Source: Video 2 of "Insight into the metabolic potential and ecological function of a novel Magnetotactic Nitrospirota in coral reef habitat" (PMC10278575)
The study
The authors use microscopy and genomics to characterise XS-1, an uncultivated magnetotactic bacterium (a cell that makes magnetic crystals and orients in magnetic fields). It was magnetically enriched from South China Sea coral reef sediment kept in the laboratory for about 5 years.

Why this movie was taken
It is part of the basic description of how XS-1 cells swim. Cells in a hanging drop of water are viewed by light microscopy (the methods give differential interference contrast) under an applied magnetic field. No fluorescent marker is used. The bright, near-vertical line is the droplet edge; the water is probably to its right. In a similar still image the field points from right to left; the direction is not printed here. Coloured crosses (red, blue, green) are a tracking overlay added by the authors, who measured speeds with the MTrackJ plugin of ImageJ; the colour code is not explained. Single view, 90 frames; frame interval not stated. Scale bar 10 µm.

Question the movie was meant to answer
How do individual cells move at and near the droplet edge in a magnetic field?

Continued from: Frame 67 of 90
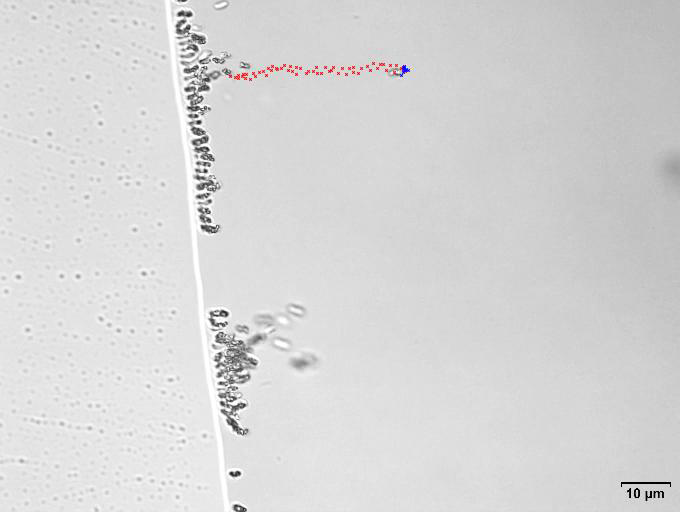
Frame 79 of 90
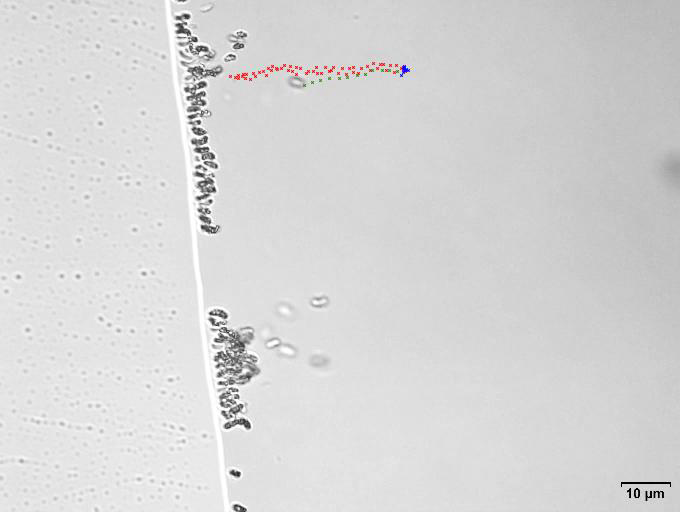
The tracked XS-1-like cell completes a reversal: its pause gives way abruptly to a sustained run toward the drop edge, nearly 20 µm in twelve frames and marked in a third colour. Run, stop and return is the sequence of escape or "ping-pong" motility, best known in multicellular magnetotactic prokaryotes but also reported in large magnetotactic rods (PMC7175107). The cell drifts only about 2–3 µm from its outward line, as expected if the magnetosomes keep holding it while its flagellar drive switches. It blurs into a pale ring as it sets off, so it probably returns at another depth, and a tight turn remains possible.

It returns at about 1.6 µm per frame, over twice its average outward speed. Multicellular forms do the opposite, leaving faster than they return (PMC11480751). Here outward travel may be a weaker reverse mode, and return the favoured direction. A rod near the tracked cell's starting point repeats the pattern on a smaller scale: it steps out about 2–3 µm at 0.5–0.6 µm per frame, hesitates, then returns 7–8 µm to the layer at about 1.4 µm per frame.

At the mound, the dark out-of-focus body I treated as one cell now separates into two, probably overlapping at different depths. The dark one swims nearly 10 µm inward and joins the crowd as the paler one edges outward.

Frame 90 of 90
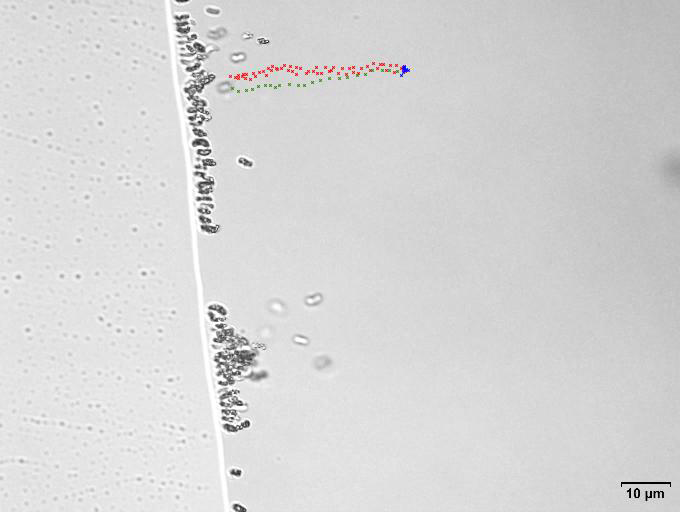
The tracked XS-1-like cell has all but completed its round trip: it swims inward another 14 µm or so and ends within 1–2 µm of the crowd, only about 2–3 µm along the edge from where tracking began. Its pace, about 1.3 µm per frame, barely slackens even near the layer, and is still about twice its outward speed. That asymmetry and the shared axis fit magnetosomes holding the cell while its flagellar drive switches between a weak outward and a strong inward mode, though the movie ends before it touches the layer. Other rods beside this layer showed a similar contrast, but some returning cells at the mound were slower, so the two speeds are not universal.

Meanwhile, other cells still leave. Between the tracked cell and the gap, a dark rod emerges almost perpendicularly and travels about 6–7 µm, at the tracked cell's own outward pace of about 0.6 µm per frame, and farther up another gains about 5 µm outward. At the mound, one bright rod appears to merge inward as its neighbour edges out. The crowd is thus probably a dynamic balance of returns and excursions, not a fixed attachment.

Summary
XS-1-like cells maintain a crowd at the drop edge through continual exchange. Magnetosomes probably hold each cell's axis while flagella push it toward or away from the boundary; neither structure is visible here. From the first frames, rods a few micrometres apart move in opposite directions, which argues against a shared current. The mound's outer face loosens around frame 22, partly refills by 27 and spreads again around 46–52, while the crowd persists.

The tracked cell swims outward about 34 µm, slowly and nearly straight, until about frame 58. It then holds within about 1 µm through 67 and returns at more than twice its outward speed, nearly reaching the layer at 90. Run, stop and return match the escape or "ping-pong" motility known from multicellular magnetotactic prokaryotes and from some large magnetotactic rods (PMC11480751, PMC7175107). Shared axis and reversed direction fit switched flagellar drive. The cell goes out of focus as it turns back, so a tight turn or a return at another depth is not excluded.

A larger, round swimmer follows fast, looping paths among the rods, then runs along the layer and leaves the field by about frame 61. Its identity is unresolved, so its behaviour should not be assigned to XS-1.

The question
The movie answers partly. Most cells stay held at the edge, while individuals make excursions away and come back. The tracked cell shows this best: outward run (frames 1–58), pause (58–67) and return close to the same line (67–90). The three mark types match these phases. Shorter returns appear around frames 24–28, 51–57 and 72–78, and fresh departures at 90. Not every rod follows the presumed axis: one moves mainly along the edge until 58.

The field's causal role is untested, because its direction is not printed and it is never visibly switched. In the companion movie of polar north-seeking motility, nearly all free cells swim the same way, straight away from a crowded edge, so one-directional swimming is also within this organism's range. Without a frame interval, absolute speeds cannot be calculated. Only one cell carries the authors' track through a full excursion.

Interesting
First, cells near the tracked one leave slowly and return fast. The tracked cell and three other rods go out at about 0.6 µm per frame and come back at about 1.3–1.6. Multicellular forms show the reverse, leaving faster than they return (PMC11480751). The outward marks also zigzag by about 1 µm, far more than the return marks; they sit near the cell's outer end, and its body tilts from frame to frame, so some of this is probably real wobble. Two flagellar modes could explain both. Slower returns at the mound show that the speeds are not universal. High-speed tracking of many cells with stained flagella, under reversed fields and controlled oxygen, would test it.

Second, the gap beside the mound, about 15 µm wide, stays largely empty, while a lone rod below the mound comes in by about frame 9 and stays nearly fixed through 90. Cells may therefore hold position without crowding and spread little sideways. Adhesion could do the same, so my confidence is moderate. Rotating or removing the field should separate the two.

Third, the round swimmer's lobed surface suggests a multicellular magnetotactic prokaryote, and spherical ones live in South China Sea reef sediments, though there they average nearly 6 µm across (PMC6142882) against about 3.5 µm here. Its looping paths favour a protist or weakly guided cell. My confidence is low. Electron microscopy, DNA staining, 16S/18S FISH and field reversal could identify it.

